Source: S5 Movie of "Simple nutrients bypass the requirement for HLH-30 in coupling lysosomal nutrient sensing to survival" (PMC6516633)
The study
The authors starve newly hatched C. elegans larvae, then give food back, and test what the transcription factor HLH-30 (the worm version of the mammalian MiT/TFE family, linked to lysosomes and autophagy) does in starvation and refeeding. They compare wild-type worms with hlh-30 loss-of-function mutants and try different foods.

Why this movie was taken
It shows the wild-type (Bristol N2) worms of a matched pair; the mutant is in another movie. Worms were starved for 33 hours at the first larval stage (L1) in salt solution (M9), kept 15 hours in CeMM, a chemically defined liquid medium of simple nutrients, then moved to agar dishes seeded with E. coli OP50 bacteria for 48 hours. Single panel, filmed with a Leica M80 stereomicroscope and colour camera; no fluorescent marker. In the assay, worms are scored alive or dead by whether they move spontaneously. No clock or scale bar is visible in the two frames checked; frame interval and playback speed are not stated.

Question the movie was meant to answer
What is the condition of wild-type worms after this treatment, judged by whether and how they move?

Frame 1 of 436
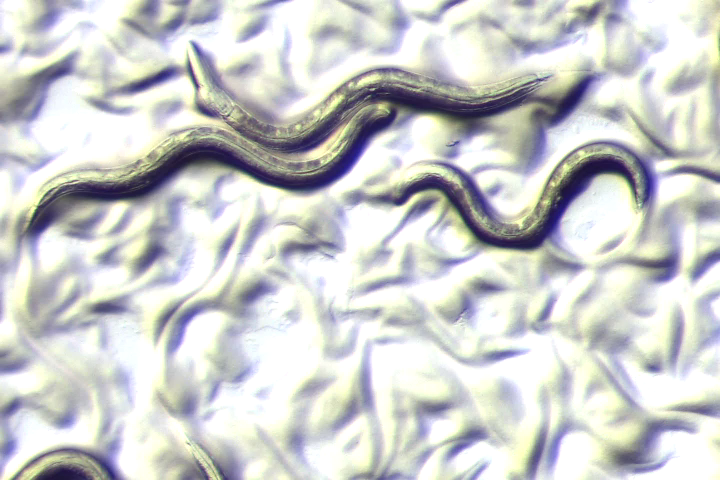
These are wild-type *C. elegans* on an *E. coli* lawn, and their movement reports whether they came through starvation and refeeding in working order. A worm crawls by passing bends along its body: motor neurons excite body-wall muscle on one side while inhibiting the opposite side, working against a pressurised body and elastic cuticle. The pharynx pumps in bacteria, and the intestine digests them and stores fat. L1 larvae hatched without food arrest development and live on reserves. In other work, HLH-30 supports starvation survival by switching on lysosomal, lipase and autophagy genes (PMC8045935). These worms have intact HLH-30, so they set the reference for whether starvation, then a simple medium, then bacteria leaves an animal able to move.

The animals have resumed growth: they are roughly four times as long as the starved L1 worms filmed at the same magnification in this study, so they are well past L1, though I cannot name the stage. They look intact and probably well fed: their bodies are full and smooth, with dense, granular contents along the trunk where the intestine lies, and they taper to fine tails. Three whole worms hold smooth alternating bends, the normal crawling posture, rather than lying rod-straight. The furrowed lawn suggests earlier crawling. Still, a dead worm can keep a curve, so only spontaneous movement in later frames can establish that they are alive.

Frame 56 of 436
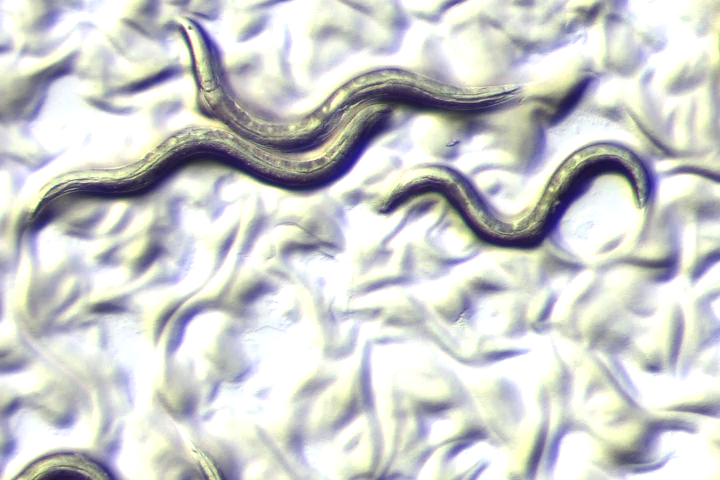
The worms are alive: their nervous systems drive spontaneous head searching, slow forward crawling and, by the end, a first reversal. The upper worm crawls forward almost throughout, its head swinging and advancing while its tail draws up along the same path, by just under a tenth of its body length. The separate worm bends and extends its head while its trunk creeps forward by about a twentieth of a length, pauses, then starts sliding backward at about frame 49. Nothing touches its head then, so this reversal is probably spontaneous. The worm touching the upper animal creeps forward slightly and probes with its head until the tip is hidden against or beneath its neighbour's flank.

The lawn stays fixed, so these are not stage shifts. A curved trunk and a separate fine tail at the field's edge also slide, so parts of two more worms are moving.

In other work, head muscles have their own motor neurons, including RMD and SMD, so a worm can search with its head while its body pauses. Dwelling on food means slow forward and backward movement, is promoted by serotonin, and is favoured after starvation (PMC8660023). Dwelling is therefore more likely here than weakness, though this short stretch cannot exclude sluggishness.

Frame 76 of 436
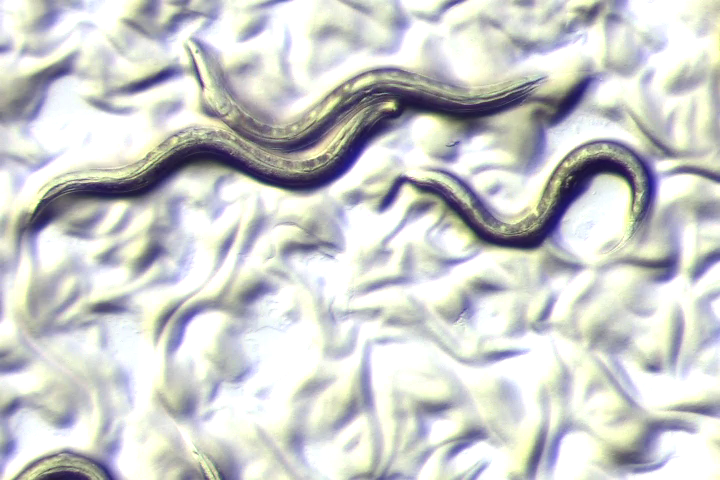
The backward motor program now runs in two worms, so it works as well as head searching. The separate worm is already reversing: it withdraws its blunter end, probably the head, and slides its fine tail further around the curved track, by another sixteenth or so of its length. The upper worm is still creeping forward until about frame 61, then switches without a clear pause, drawing its head back while its tapered tail pushes out behind. Their trunk bends stay nearly fixed on the lawn while the body slips through them, as expected when bends travel tail-to-head and propel the animal backward. The worm between them keeps its tail in place, but its hidden head tip comes into view.

In other work, AVA interneurons drive reversal through the A-type motor neurons. The two reversals overlap but start a dozen frames apart, so one shared jolt is unlikely to have set off both. Contact could contribute for the touching worms, but spontaneous switching is simpler. Engaging the whole trunk makes local weakness less likely than ordinary dwelling as the reason for the limited travel.

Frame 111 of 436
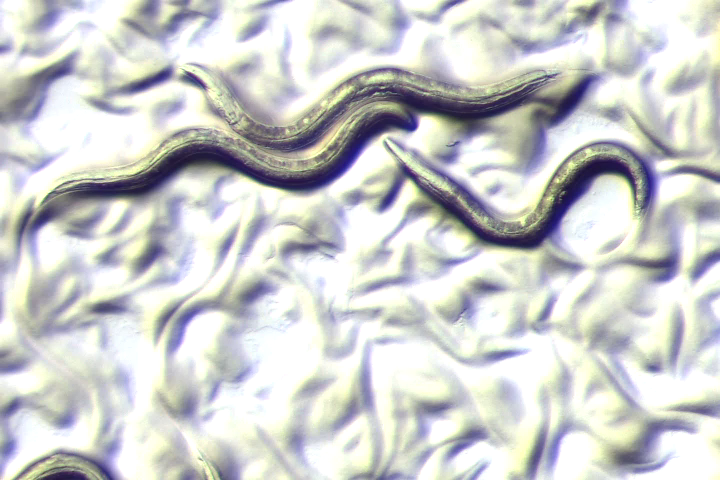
The reversals were brief and ended differently: the separate worm's nervous system returns to forward drive, while the upper worm's trunk simply parks. The separate worm stops backing near frame 80, then straightens and extends its head while its fine tail pulls forward along its curved track, by about a twentieth of its length, before pausing near frame 100. The upper worm backs a little longer, to about frame 87. Its trunk then stays still while its head reaches sideways. The middle worm crawls steadily forward by about 4% of its length: its head slides out from its neighbour's flank and the tip curls away as its tail draws in, so its trunk muscle is working too.

In other work, AVB interneurons and B-type motor neurons drive forward crawling and oppose the AVA-led backward circuit; pausing with a mobile head shows that ending a reversal need not start a forward run. Short, opposite moves with little net travel fit dwelling on food, and the staggered endings suggest each animal sets its own reversal length. A rounded structure behind the upper worm's head, probably the pharynx's terminal bulb, supports the head assignment; pumping cannot be resolved.

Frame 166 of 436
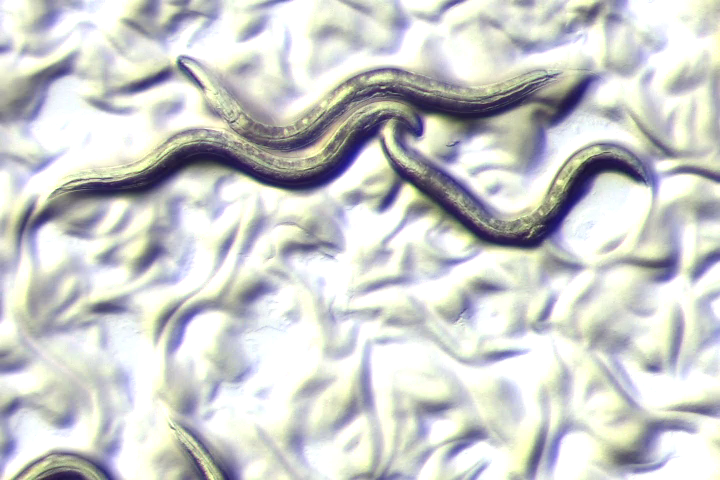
The separate worm is now crawling forward: its trunk muscle passes bends backward relative to the body, driving it along its own track. After a pause to about frame 128, a textured patch at mid-body, perhaps the developing vulva, slides headward through a nearly stationary bend, and its tail draws up, vacating part of the groove. The animal advances a little under a tenth of its body length, its longest forward run so far, so its forward drive can recruit the whole body and not just the head.

The middle worm straightens its head along its neighbour's flank, then curls it tightly away, meeting the separate worm's upturned head; its tail inches forward. In other work, nose touch excites neurons such as ASH, FLP and OLQ and can trigger withdrawal, but neither animal has retreated yet. The upper worm swings its head with its trunk parked.

The worm whose fine tail already showed at the field's edge pushes much more of it into view between about frames 127 and 148, then stops. Since the leading end is the tail, that animal has reversed, so backward drive works beyond the three whole animals. The mixture of crawling, reversing and pausing still fits dwelling on food.

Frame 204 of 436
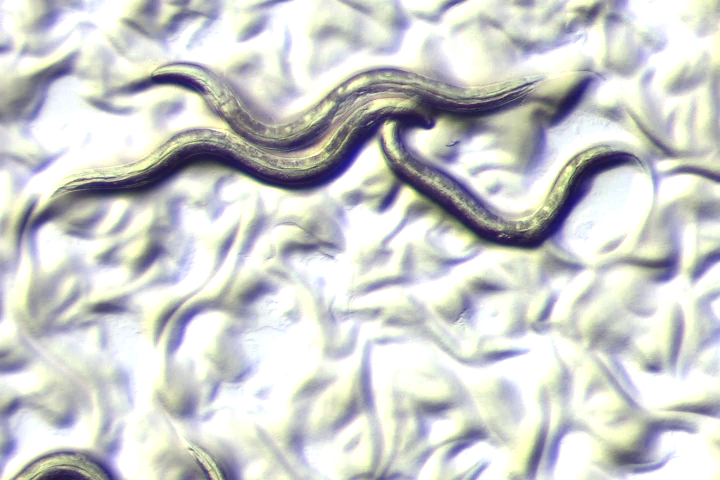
The separate worm's trunk keeps propelling it forward while its head is in contact with a neighbour, and the upper worm joins late with a forward crawl of its own. The separate worm's tail draws up steadily along its track and flank texture slides headward, advancing it by about 7% of its length with its head against the middle worm.

The upper worm's head bends to one side, then swings across and reaches out the other way. From about frame 186 its tail also draws up, advancing the body by roughly a twentieth of its length. The pharyngeal bulb region and trunk granules slide headward through nearly fixed bends, so a head search has turned into whole-trunk propulsion after a long pause.

The middle worm uncurls its head, extends it past its neighbour's head and curls the tip again, with its trunk almost still. Neither it nor the separate worm backs away from this sustained contact. The touch is probably too gentle to trigger escape, or has been adapted to, so the lack of retreat need not mean a sensory defect.

The worm at the field's edge draws its tail back, now moving forward. Repeated small, independent movements still favour dwelling over paralysis.

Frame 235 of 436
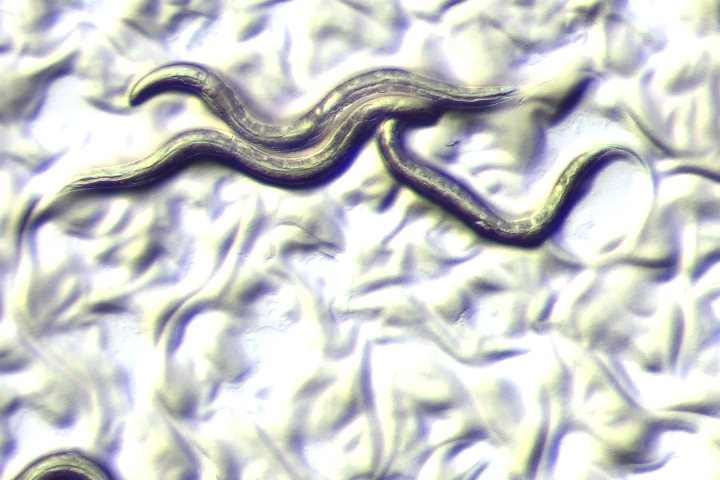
The upper worm keeps crawling forward, extending its slow advance: its motor circuit runs steady trunk propulsion while the head steers separately. The head bends to one side, straightens and reaches ahead, then bends back to the same side, while the tail creeps up the track throughout. The bulb region and bright trunk granules slide headward through bends that stay put on the lawn, for a net gain of about 6% of a body length. In other work, forward crawling uses more than one rhythm generator, and head and tail can oscillate at different frequencies when their coupling is weakened (PMC5780042), so head and trunk need not move in step.

The middle worm uncurls its head and lays it along its neighbour's flank, its trunk parking after a slight early creep. The separate worm also keeps crawling, by about a twentieth of its length, while its head stays against the middle worm, still without retreat.

The worm at the field's edge pulls its fine tail fully out of view, continuing its forward crawl. Slow progress by several animals still fits feeding worms, although it cannot measure vigour.

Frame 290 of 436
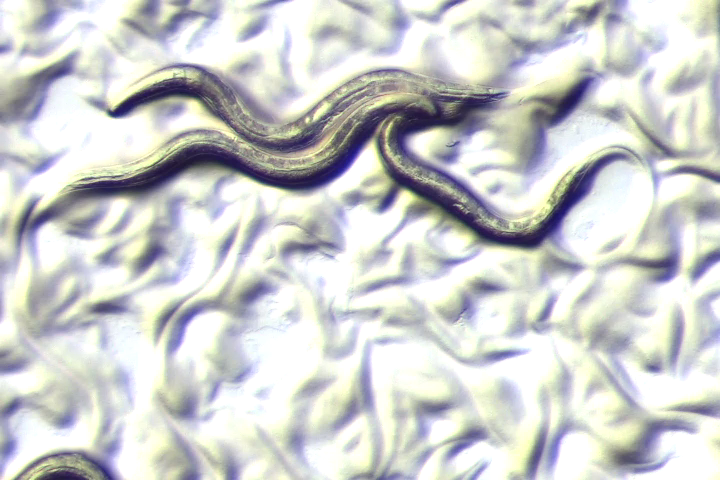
The separate worm continues its slow forward crawl, so head contact with a neighbour does not stop its trunk muscle from propelling it. Bright flank granules creep headward through the same bends and the tapering tail draws up its track, adding about 6% of its length. Its front end turns more sharply where it meets the middle worm and slides beneath or alongside that animal's head, emerging dimly on the far side by about frame 277. The middle worm first extends its head along its upper neighbour's flank, then curls the tip back toward the separate worm while its tail stays parked.

The upper worm straightens and extends its head ahead, flicking the tip, as its tail inches up, adding about 3% of its length, most of it early. Pushing past one another without reversal is more consistent with habituated or sub-threshold touch than with escape. In other work, worms commonly tolerate such contact on food, but this alone does not test touch sensitivity. Trunk progress is slowing in both crawling animals, but all three heads remain spontaneously active, which fits a bout of dwelling settling rather than a loss of motor function.

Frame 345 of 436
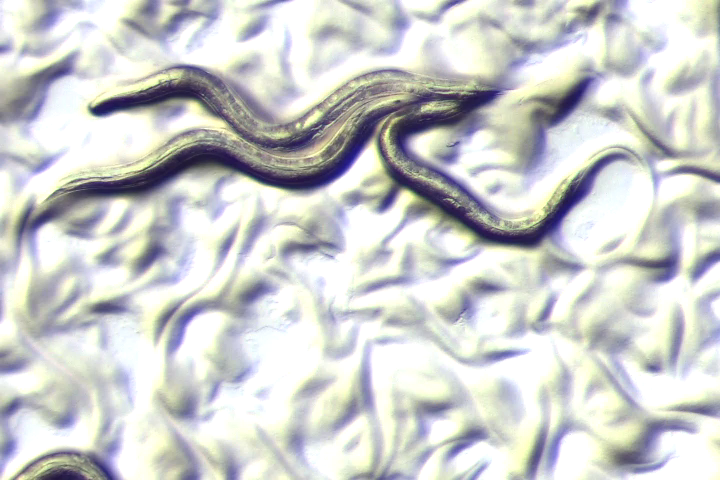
The middle worm makes a small backward slide from about frame 326, suggesting that its reversal program has engaged for the first time here. Its tapered tail, long parked, pushes out along its track by about 3% of its length while the trunk bends hold their place, and its head no longer forms the conspicuous curl beside the separate worm. In other work, nose touch can trigger such brief withdrawal, but spontaneous reversal is also common during dwelling. The upper worm creeps forward, which is the same way over the lawn, at about the same time. It moves less than the middle worm does, so drag through the shared moist film could help but can hardly account for the whole slide. If the slide is active, it weakens my earlier suggestion of fully habituated touch.

The upper worm sweeps its head from one side to a tight curl on the other, then straightens and reaches ahead as the pharyngeal bulb region advances slightly. The separate worm's trunk and tail are nearly parked while its front end lies among the others, so local pausing continues alongside activity.

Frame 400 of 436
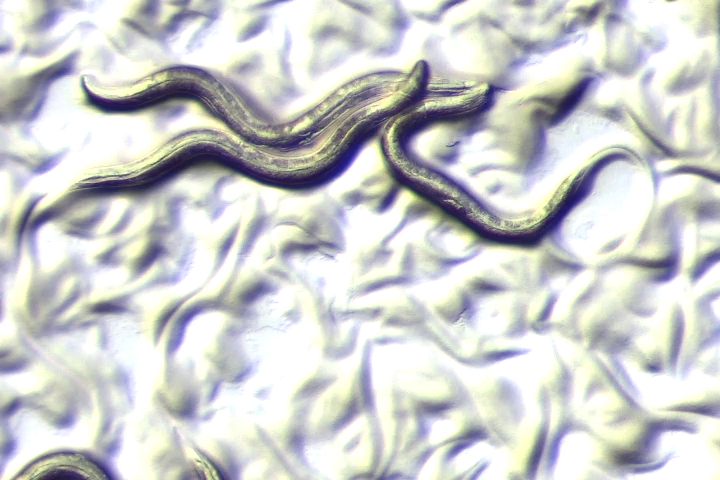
The middle worm has returned to forward drive and crawls onto its upper neighbour, so its earlier backward slide was brief. Its head appears against the neighbour's flank, then crosses the back until the tip projects beyond the far side, while its fine tail draws up along its track. The upper worm's trunk granules creep slightly the opposite way, toward its own head, so drag between the two cannot explain this advance. Crossing a living body takes trunk thrust with independent head steering, and head contact triggers no retreat.

The upper worm curls its head tip upward as it inches forward. The separate worm keeps its trunk parked, but its head tip is now exposed, bending over the upper worm's tail, which shows that it had passed alongside the middle worm's head. A narrow worm end slides in at the field's edge, possibly the animal that left earlier. Sustained, independently directed movement still fits healthy dwelling on food.

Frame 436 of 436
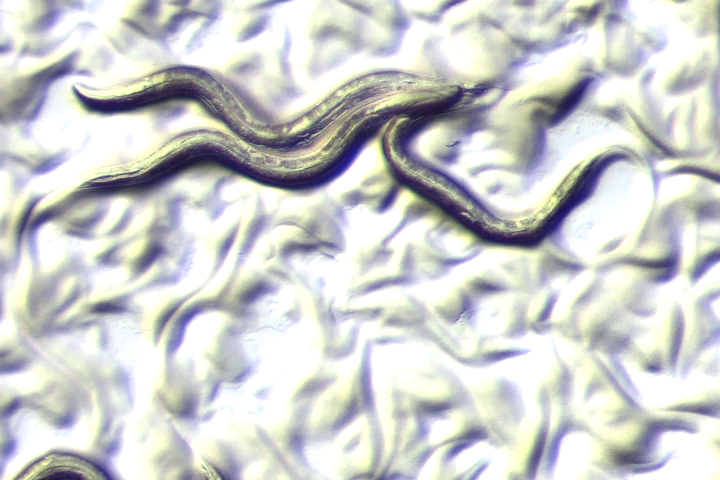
The separate worm goes into reverse as the middle worm's head sweeps onto its own, after a long trunk pause. The middle worm swings its head off the upper worm's back and reaches along that neighbour's tail, drawing its own tail forward. The separate worm's flank granules begin sliding tailward at about frames 415 to 418, just before or as the neighbour's head tip overlaps its head. That head then retracts beneath its neighbour, and the trunk backs by about 4% of its length through nearly fixed bends. In other work, nose or anterior touch recruits the AVA-led backward circuit. Here the start does not clearly follow the overlap, the two heads had already been close, and this worm reversed near frame 49 with nothing touching its head. A spontaneous reversal is therefore at least as likely as a touch response, and a mechanical push may add to it.

The upper worm uncurls and extends its head, then lifts the tip again, with its trunk almost parked.

The three whole wild-type worms therefore end the movie alive, steering, crawling and reversing. This fits recovered animals dwelling on food, but one field gives no survival rate, and HLH-30's contribution needs the matched mutant.

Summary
Wild-type worms survived L1 starvation, defined medium and return to bacteria with working nerves and muscle, and they grew: they are roughly four times as long as the starved L1 worms of the same study. A worm crawls when motor neurons pass alternating body-wall muscle contractions along its trunk; head muscles steer partly independently. Times are frame numbers, because the frame interval is not stated. The upper worm crept forward until about frame 61, reversed to about 87, then parked its trunk for about a hundred frames while its head kept searching. It crawled forward again from about 186, most strongly to about 250. The separate worm reversed from about 49 to 80, briefly went forward, paused, and crawled forward from about 128 with gradual slowing, parking by about 345. The middle worm mostly searched and inched forward, slid back from about 326 to 350, then crawled onto its neighbour by frame 400. The separate worm reversed again from about 415. The upper and middle worms ended about a sixth of a body length ahead of where they began, and the separate worm about a quarter. Parts of two more worms at the field's edge also moved. In other work, dwelling worms move slowly forward and backward on food, and starvation favours dwelling (PMC8660023).

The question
The three whole worms are alive by the assay's criterion, since each moves spontaneously, and each both crawls and reverses. Whole-body forward crawling appears by frame 56, reversal from about frame 49, and crawling over a neighbour by frame 400. Their growth shows that they used food, and their full, granular trunks suggest good nutrition but do not prove it. The movie clearly answers whether and how these animals move, but only partly describes their general condition. Slow progress probably reflects dwelling on food, though mild sluggishness remains possible without speed or a never-starved control. One field gives no survival rate. In the study's matched movie, two *hlh-30(lf)* worms given the same defined-medium step are also large and crawling. The *hlh-30(lf)* worms moved straight from starvation to bacteria lie small and motionless. The wild-type movie alone cannot show what HLH-30 does.

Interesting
1. Heads sweep while trunks stay parked, most clearly in the upper worm from about frame 88 to 186. This may reflect separate head and trunk drive during feeding; I am confident of the movement, less of the cause. Test by calcium imaging of RMD, SMD and B-type motor neurons on and off food, with never-starved controls.

2. Touch does not obviously dictate reversal: sustained head contact brought no clear retreat (frames 204–290), a reversal began untouched near frame 49, and another began as a neighbour's head arrived (frames 415–418). Reversals may be mostly spontaneous, with touch only shifting their odds. I have low confidence, from few events. Test with calibrated nose touches, fed versus starved-and-refed, and in touch-defective mutants.

3. Two reversals of similar length ended differently: the separate worm soon went forward, whereas the upper worm parked its trunk for about a hundred frames. The end of backward drive and the start of forward drive may be separate decisions, the second depending on feeding state. Confidence is low, from two events. Test by imaging AVA, AVB and the serotonergic NSM neurons through many reversals on food, in wild type and serotonin-deficient *tph-1* mutants.

